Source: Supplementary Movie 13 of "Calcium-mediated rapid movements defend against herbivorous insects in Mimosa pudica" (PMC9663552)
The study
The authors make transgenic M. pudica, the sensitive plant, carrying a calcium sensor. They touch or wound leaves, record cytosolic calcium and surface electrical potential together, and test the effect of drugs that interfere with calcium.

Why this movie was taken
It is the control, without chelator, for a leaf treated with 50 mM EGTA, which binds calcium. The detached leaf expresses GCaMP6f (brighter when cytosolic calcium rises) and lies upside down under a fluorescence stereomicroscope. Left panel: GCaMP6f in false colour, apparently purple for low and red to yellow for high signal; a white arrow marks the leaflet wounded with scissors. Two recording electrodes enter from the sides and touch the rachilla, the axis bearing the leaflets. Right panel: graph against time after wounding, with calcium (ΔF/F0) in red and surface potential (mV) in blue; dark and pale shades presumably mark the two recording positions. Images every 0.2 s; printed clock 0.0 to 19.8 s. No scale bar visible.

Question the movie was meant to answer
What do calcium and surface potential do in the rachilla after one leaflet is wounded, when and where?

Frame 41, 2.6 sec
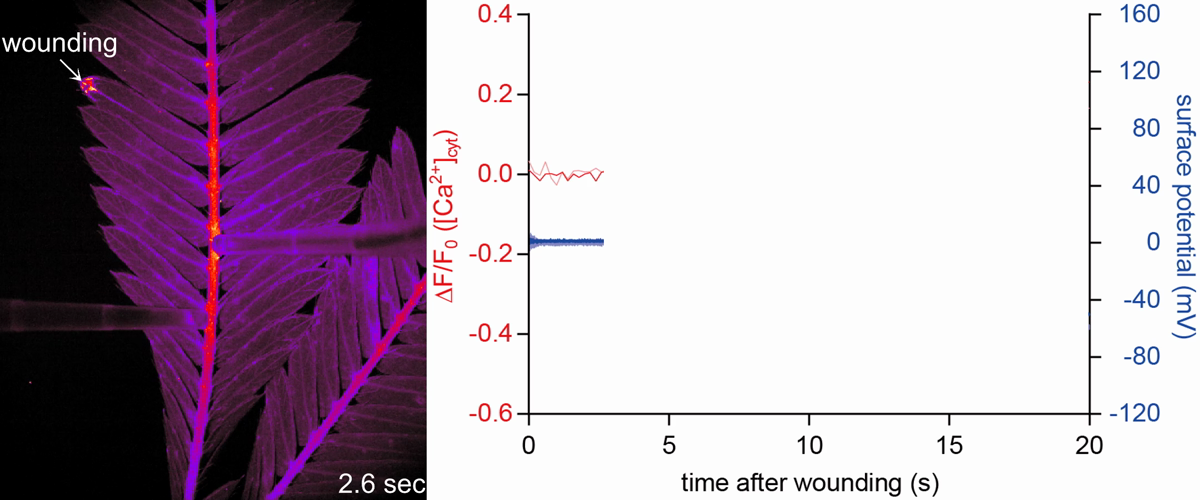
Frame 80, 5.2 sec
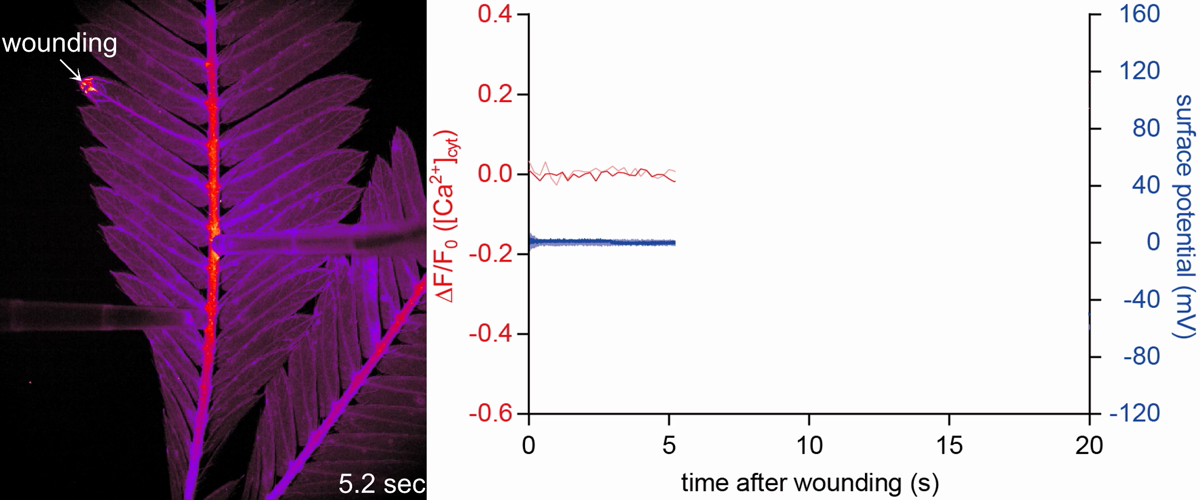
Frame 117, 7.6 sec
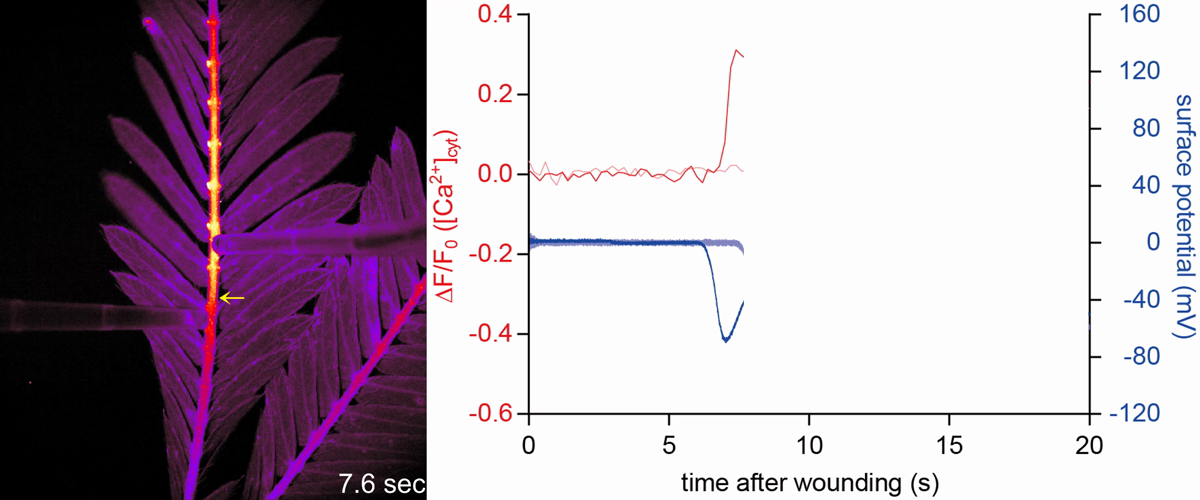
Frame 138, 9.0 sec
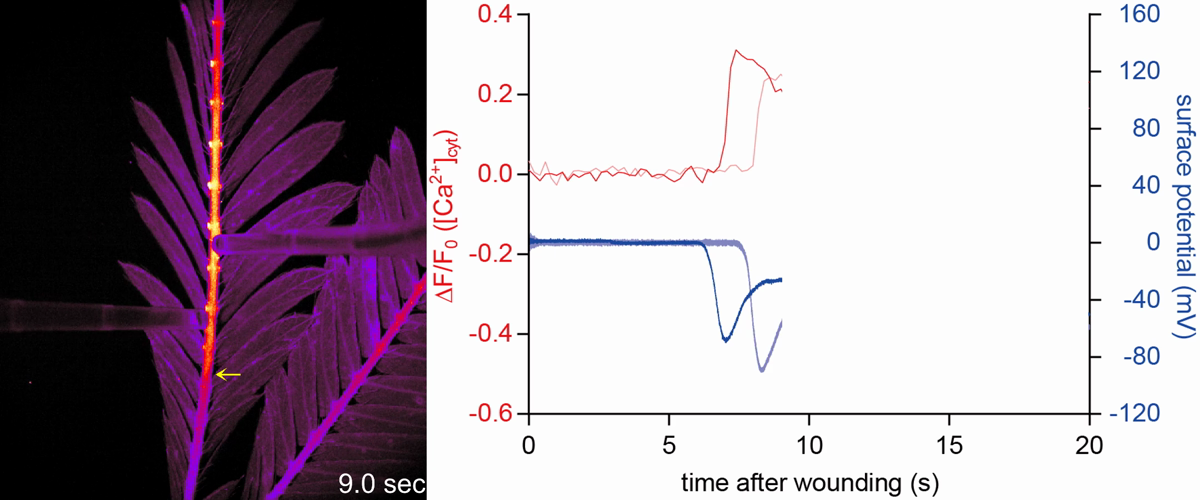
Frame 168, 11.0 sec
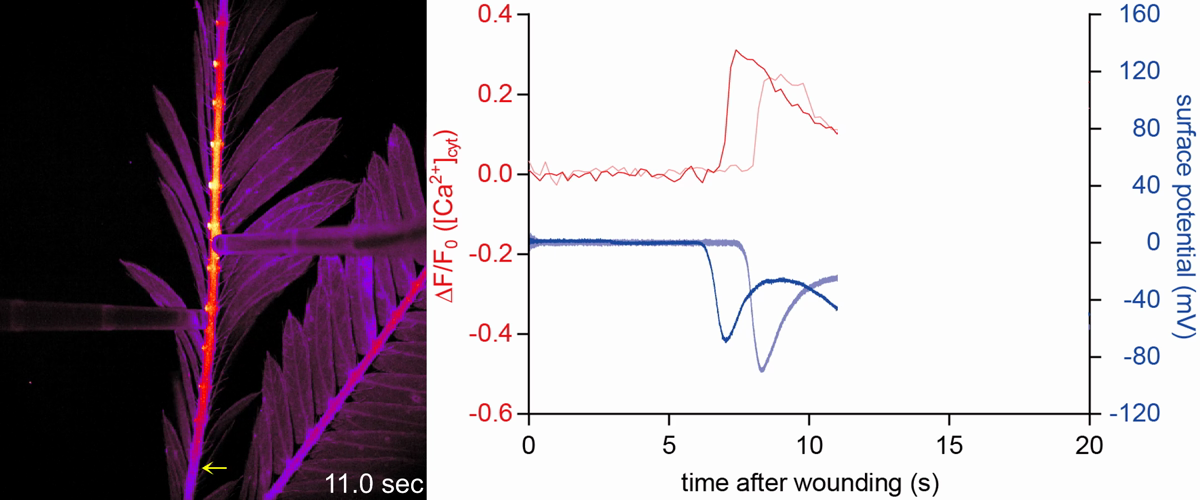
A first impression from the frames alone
The slow second signal may leave the wounded leaflet's node at about the same time as the fast wave, as a continuation of the vein wave that triggers the spike. Seen: the vein wave reaches the leaflet base near 5.0 s and the fast rachilla wave starts at 5.4 s. The second voltage fall starts near 9.5 s at the nearer site and 13.2 s at the farther one. Inference: the wounded node lies roughly 1.3 times the electrode spacing from the nearer electrode. Extrapolating the second voltage fall back at constant speed puts it at that node near 4.5-5 s, about when the vein wave arrives. The two rachilla signals could then be one slow carrier (chemical, pressure or flow) that enters from the vein, fires a self-propagating action potential at the node and creeps on behind it as a variation potential. Weak points: onsets of the second calcium rise extrapolate to nearer 8 s, and beyond the farther electrode the slow calcium front moves faster than this constant speed, so the common origin is suggestive only. Action potential followed by variation potential is known in Mimosa; the shared launch point and the vein wave as trigger are the proposal.

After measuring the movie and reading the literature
Slow Mimosa wound signal traces to spike's origin
In five cut Mimosa leaves the slow signal recedes from the same leaf node where the fast spike starts, and if its speed is constant it left there within about 3 seconds of the spike, but whether one slow messenger from the vein causes both was not tested.

What could not be tested comes first. No movie shows the slow front crossing the wounded node; the nearest traced point is 57 px away. The vein wave could be followed to the base before the spike in only 1 of 5 electrode movies. Nothing here separates a chemical from a pressure change, and no touch or drug movie was opened.

In that one leaf the sequence is clear. Calcium rises along the cut leaflet's midvein from 1.2-1.4 s and is near the base at 5.0 s, while comparison leaflets stay flat. At 5.4 s the rachilla rises at that leaflet's node and a fast wave runs both ways. The second voltage fall reaches the electrodes at 9.7 and 13.5 s (10%) or 10.5 and 14.2 s (50%). Carried back at constant speed, it leaves the node at 4.5-5.5 s, SD 1.1 s. The reader's arithmetic holds. The same method puts the visible start of the fast wave 0.3-0.8 s too early in 4 of 4 movies.

Kymographs add the main evidence: in 5 of 5 leaves a slow front recedes from the fast wave's node, basipetally in three and acropetally in two. Constant-speed launches fall between -3.2 and +2.7 s of the fast start, although the signals are about 4-17 s apart at the electrodes. A shared place is well supported. A shared time is not tight: V50 agrees within 1 s in 1 of 5, and is later than the spike in 4 of 5. If curvature is allowed, Movies 8 and 10 launch 4-5 s late, with wide errors; a diffusive fit gives 6-9 s late but fits worse in 4 of 5. A second signal following through the same vein remains a serious rival.

Speed gives mixed support. In the main leaf the slow signal (19-26 px/s) resembles the vein wave (28 px/s), not the spike (56 px/s). In Movie 14 a weak, partial vein front gave 11.7 px/s against 26-34 px/s for the slow signal: 1 of 2. The published touch trace shows the spike without the slow second phase (Fig. 2i), so that phase goes with wounding.

The paper reports the vein wave, the pulvinar rise after it, AP and VP, and xylem chemicals for VPs, and plots this recording in Supplementary Fig. 6e, but its table gives first-peak velocities only. Mimosa VPs preceded by APs after cutting are known from PMC10198565; xylem-borne VP carriers are also known. What remains new is a rough trace-back in five leaves and the untested proposal that vein wave and VP are one carrier.

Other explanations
1. Two wound signals through the same vein and node, the slow one arriving or starting 1-5 s after the spike. For: V50 and linear calcium launch later than the spike in 4 of 5 each; curved fits +4 to +5 s in Movies 8 and 10; fast-wave calibration errs early in 4 of 4. Against: Movie 9; main-movie speed match. About 0.3.
2. Late consequence of the AP itself. Against: the published touch trace has the spike without the second calcium rise or deep second fall (Fig. 2i; one typical trace, no touch movie opened); fast-to-slow delay grows with distance in 5 of 5. About 0.05.
3. Pressure/flow change rather than chemical. Not separable here, and may be the same single-carrier account; as a separate mechanism with its own launch, about 0.1.
4. Coincidence of a two-point extrapolation: main-movie SD 1.1 s and landmark spread 1 s; the exact 4.5-5 s match is probably partly luck, since other leaves scatter by 2-3 s. As the whole account of the shared place, about 0.05.
5. Movement or display artefact. It spoils the main calcium minimum at y 60-285, but not the oblique fronts in Movies 8, 9, 10, 14 or the electrode records. About 0.05.

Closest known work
PMC9663552 (source, opened): vein wave, then AP and VP, xylem-chemical idea. Not found there: tracing the second signal back to the node.
PMC10198565 (opened, passages), nearest outside paper: Mimosa VPs after heat or cutting are preceded by APs, with a delay after cutting; says Houwink's recordings suggest the same. Differs: electrodes on petiole and stem, no calcium imaging, no common launch point.
PMC7284940 (opened, passages): Ricca and Houwink; VP as stimulating chemicals in xylem, slower than AP.
PMC5601289 (opened, passages): xylem mass flow of a chemical explains VPs and slowing with distance; it warns against constant-speed extrapolation.
PMC9586480 (opened, passages): Arabidopsis vascular calcium waves resemble tracer bulk flow.
PMC6872641, PMC12054841 (search abstracts only): dispersion and poroelastic models.
Left as new: a rough trace-back of the slow front to the spike's node in five leaves, and the proposal that vein wave and VP are one carrier.

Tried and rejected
Square-root (diffusive) fit of the slow calcium front: launches 5.6-9.1 s after the fast start in 5 of 5, against the claim if true. It fits worse than linear in 4 of 5 (rms 0.20 vs 0.16 main, 1.05 vs 0.55 Movie 9, 1.10 vs 0.72 Movie 10, 0.31 vs 0.26 Movie 14) and better in Movie 8 (0.97 vs 1.04). Quadratic launches minus fast start: main +2.3, Movie 8 +4.9, Movie 9 +0.3, Movie 10 +4.0, Movie 14 +1.1 s, with wide bootstraps. Quadratic slightly better than linear in Movies 8, 9, 10, so slowing is likely there.
Vein kymographs: no front in 8, 9, 10 (uninformative: leaflet displaced, out of field or folded); Movie 14 front followed only about 40 of 106 px before the spike, speed 11.7 px/s.
Automatic AP times for the overlapped pale trace in Movies 8 and 9 are unreliable at some levels; Movie 9 AP voltage was left out of the calibration. Movie 5 too short.

